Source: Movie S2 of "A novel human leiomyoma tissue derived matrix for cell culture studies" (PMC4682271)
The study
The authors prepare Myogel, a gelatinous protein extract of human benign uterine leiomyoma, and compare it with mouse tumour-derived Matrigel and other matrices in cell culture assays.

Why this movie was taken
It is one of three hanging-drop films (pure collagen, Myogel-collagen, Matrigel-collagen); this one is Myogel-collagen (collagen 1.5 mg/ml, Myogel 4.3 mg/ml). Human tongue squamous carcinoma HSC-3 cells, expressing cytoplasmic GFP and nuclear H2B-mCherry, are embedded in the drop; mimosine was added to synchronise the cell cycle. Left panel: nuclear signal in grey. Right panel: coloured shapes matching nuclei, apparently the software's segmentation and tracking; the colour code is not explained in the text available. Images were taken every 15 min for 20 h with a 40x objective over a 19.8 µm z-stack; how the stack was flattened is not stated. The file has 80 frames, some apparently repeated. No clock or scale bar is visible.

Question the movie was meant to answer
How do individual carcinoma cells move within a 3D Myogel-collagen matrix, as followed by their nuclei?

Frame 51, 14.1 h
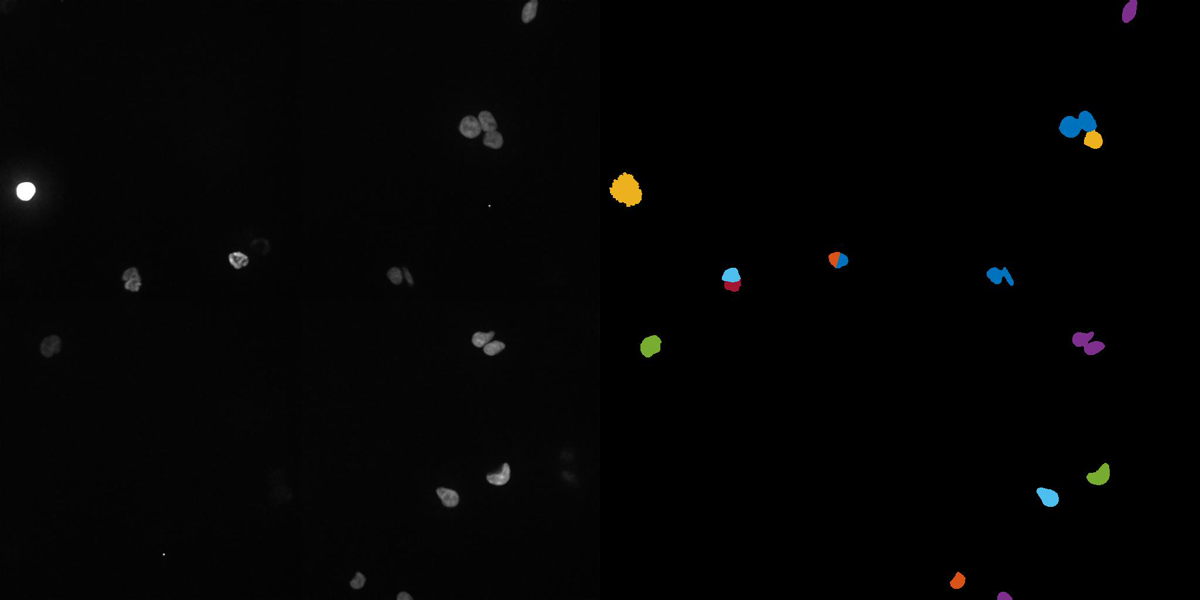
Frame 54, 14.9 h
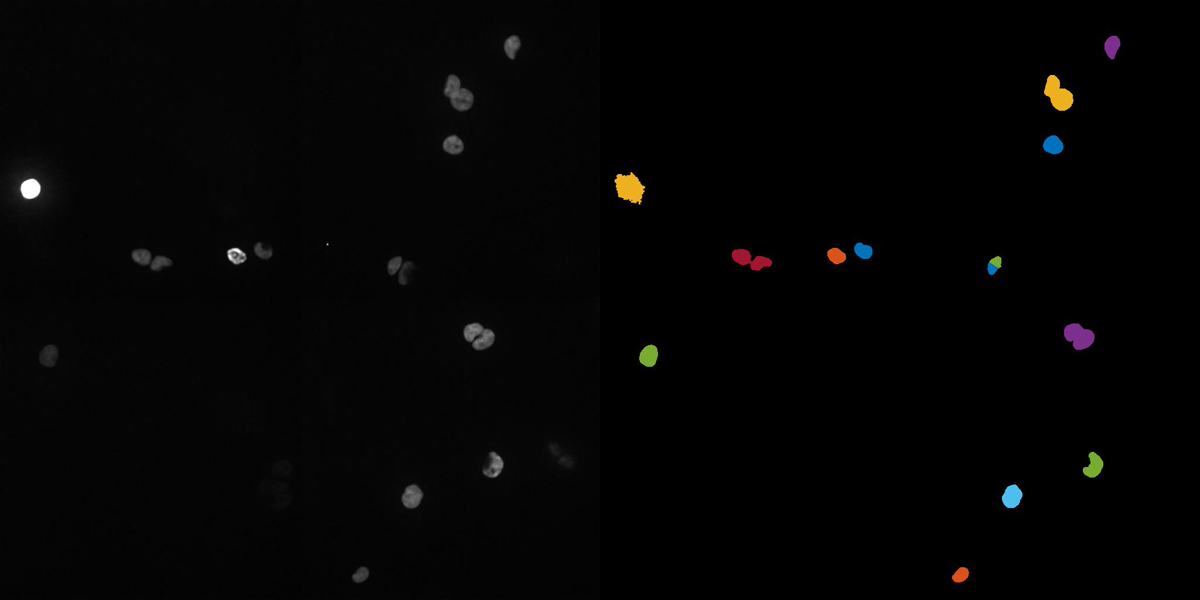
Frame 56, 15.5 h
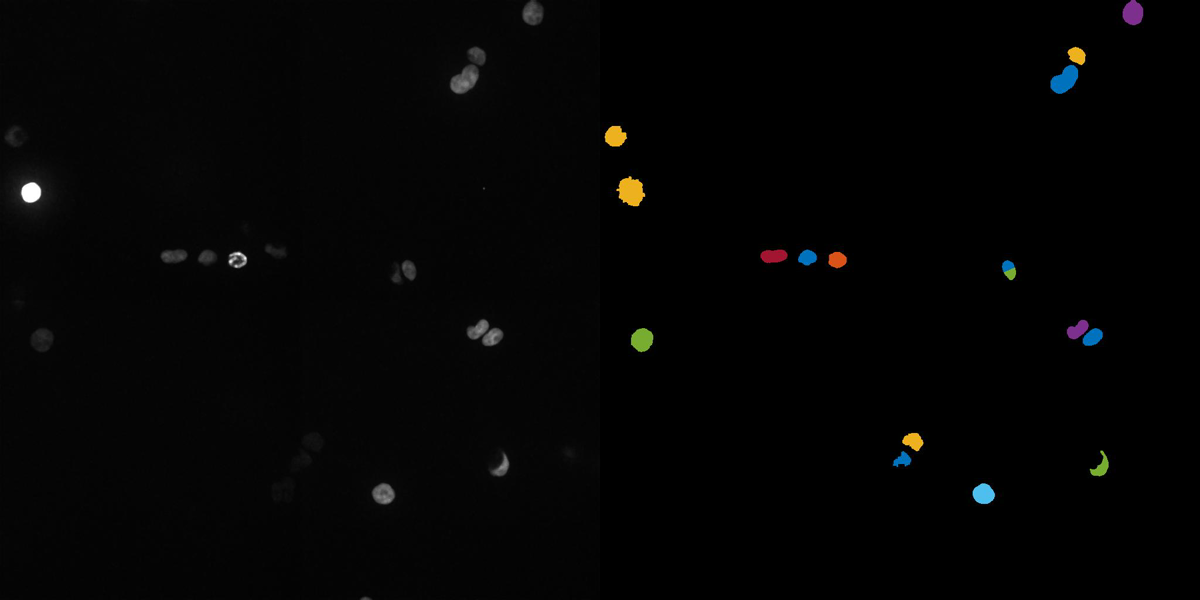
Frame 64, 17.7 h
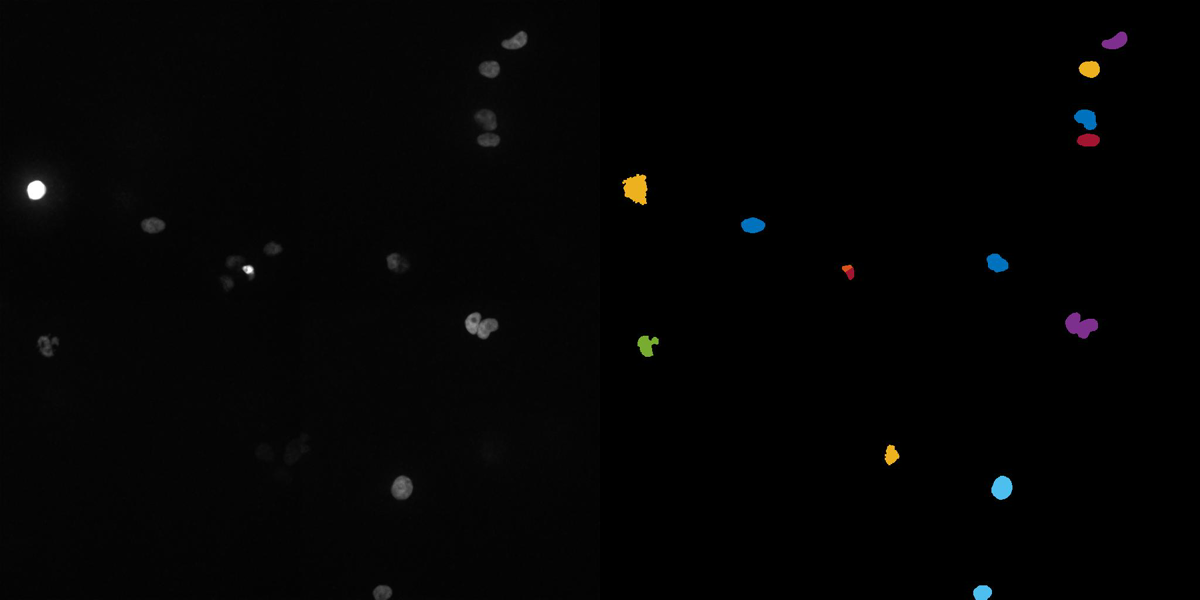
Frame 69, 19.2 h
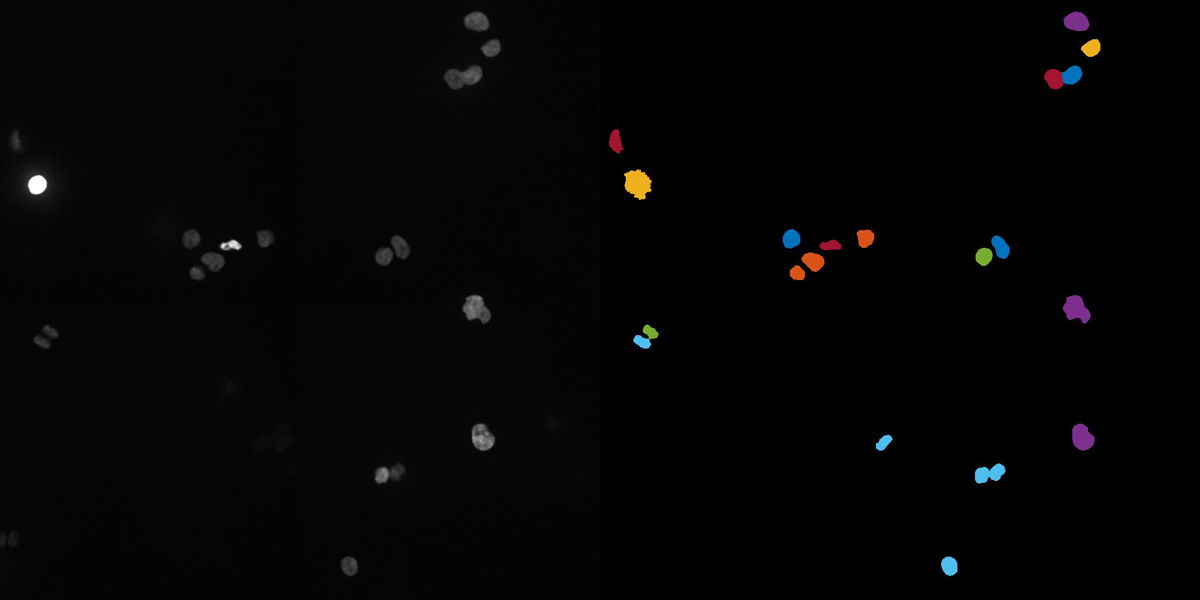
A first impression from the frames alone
A nucleus is bent into a thin crescent around a round hollow, recovers, and appears to enter mitosis hours later. Seen: the nucleus is indented by 14.1 h, thins to a sliver by 15.5–16.3 h, fades, returns hollowed near 18.3–18.6 h, is oval at 19.2 h and is a cluster of condensed clumps at 20.0 h; the summary says daughters follow three frames later. The hollow stays dark in H2B-mCherry. Known: a host nucleus pressed into a crescent is typical of cell-in-cell structures or large vacuoles, and squeezing can damage nuclei. Inference: a large vacuole, an unlabelled engulfed body or a matrix obstacle pressed on the nucleus and was then released. Division soon after such distortion would be informative about tolerance of nuclear strain or the fate of an engulfing cell.

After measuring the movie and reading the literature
Dented nucleus drifts out of view, then divides
In two films a cancer cell's nucleus was dented, looked like a thin dim crescent for a while, rounded up and then divided, but the thinning and fading are probably mostly the dented nucleus leaving the imaged depth.

Two things cannot be tested here: whether the nucleus left the imaged depth, and what dented it. The films show nuclei only, flattened by an unstated method.

What is seen: one nucleus in the Myogel-collagen film is round until frame 41, briefly notched in 42-45, notched again from about 49-50, a thinning dim crescent to 60, barely visible in 61-65, a cup in 66-68, an oval in 69-70, clumped chromosomes in 71-72, and two nuclei from 75. It is one nucleus throughout: the blob is never lost and neighbours stay 49 px or more away.

The dent is real. Concavity is present at about 80-102% of baseline signal. In simulation a convex body leaving the slab stays convex (0.91 or more), while a dimpled one that looks oval when inside becomes a crescent as it leaves. That matches both the thinning and the one-frame return to an oval. So I read the sliver as a moderately dented nucleus seen in part, not as extreme compression. Signal falls to 2-12% and recovers, which bending alone would not do. Evidence against or weak: the hollow-side glow does not separate the readings in frames 55-58, most real dimming tracks are poor controls, and the simulation used assumed sizes.

Checking the other films changed one point. The same order of events occurs in pure collagen: dented, dim and partial, oval, clumped, two masses. So it is found in 1 of 2 other films and is not special to Myogel. I found none in Matrigel-collagen, without an exhaustive hand search. It is not a rule: 2 of 3 main-film mitoses with usable history show no sustained crescent, and a collagen nucleus is a horseshoe on and off for some 40 frames without dividing.

The delay is 3 frames from last crescent to clumped chromosomes, under an hour, not hours. Oval recovery may reflect reorientation, return to depth, or cell rounding; these are not separable.

Cell-in-cell is unlikely: no labelled inner nucleus, and two daughters form, whereas engulfing hosts are described as prone to division failure. A vacuole, neighbour or fibre stays open.

The paper plots speed only and gives average roundness in words. Reversible dents, recoil in collagen and crescent HSC-3 nuclei are in print, and inward shape changes before mitosis are reported in an abstract I could not open. Two examples without depth or cytoplasm data are a modest addition.

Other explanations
1. Strong bending by a large vacuole with the nucleus always in depth: about 10%. For: smooth round hollow; glow test does not exclude it in 55-58. Against: signal falls to 2-12% in 61-65 and returns.
2. Engulfed cell (entosis): about 6%. For: crescent host nucleus is the recognised sign and HSC-3 forms such structures. Against: no labelled second nucleus in the hollow; hollow gone by 70; two daughters form. An unlabelled or dead body is not excluded.
3. Neighbour or collagen fibre as main cause: about 7%. For: transient obstacle dents are known. Against: hollow is wide and round; matrix not imaged.
4. Dent as part of late-G2/prophase shape change: about 4% as main cause. For: two cases here divide soon after; inward fluctuations before mitosis are reported (abstract only). Against: 2 of 3 main-film mitoses lack it over the preceding 26 or more frames and a collagen horseshoe does not divide.
5. Clipping of a normal convex nucleus: about 2%. Contradicted by checks.
6. Two nuclei mistaken for one: about 1%. Contradicted by checks.
Rivals 1-4 could also supply the dent within the preferred reading.

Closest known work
Nearest opened: PMC9376816. Same: nuclei form transient deep dents around obstacles and collagen fibres and recover. Differs: known narrow obstacles; the passages read say nothing on later division.
PMC10572403 (opened): HSC-3 spheroids with semilunar host nuclei, inner nucleus not always visible; fixed sections.
PMC5505699 (opened): live entosis, outer cells prone to division failure; here two nuclei form.
PMC7563411, PMC10907354 (opened): reviews of crescent host nuclei, disturbed host cytokinesis, release of inner cells.
PMC6627020 (opened): HT1080 nuclei deform and re-round in 3D collagen.
PMC10338514 (not opened, abstract): inward nuclear shape fluctuations increase in late G2 and early prophase. Likely relevant; scale and duration not compared.
Left as new: two dated HSC-3 examples of dent, recovery and division in 3D gels, cause unknown.

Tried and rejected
Splice or identity swap: rejected. Repeated frames: none near-identical. Bleaching or death: rejected, signal returns and the cell divides. Dimming alone gives crescents: rejected by simulation, weakly by real tracks. Dent as a regular prelude to mitosis: not supported, 1 of 3 in the main film. That count left out one main-film seed that failed, one with only 4 frames of history (its nucleus is notched in frames 1, 2 and 4), and two collagen seeds with merged or torn-looking nuclei. Automatic crescent counts (50, 51, 15) are mostly touching pairs and mitoses and give no rate. Display clock: 80 frames at 15 min is 19.75 h, but the supplied clock puts frame 72 at 20.0 h and the other films have 97 frames, so durations are given mainly in frames.

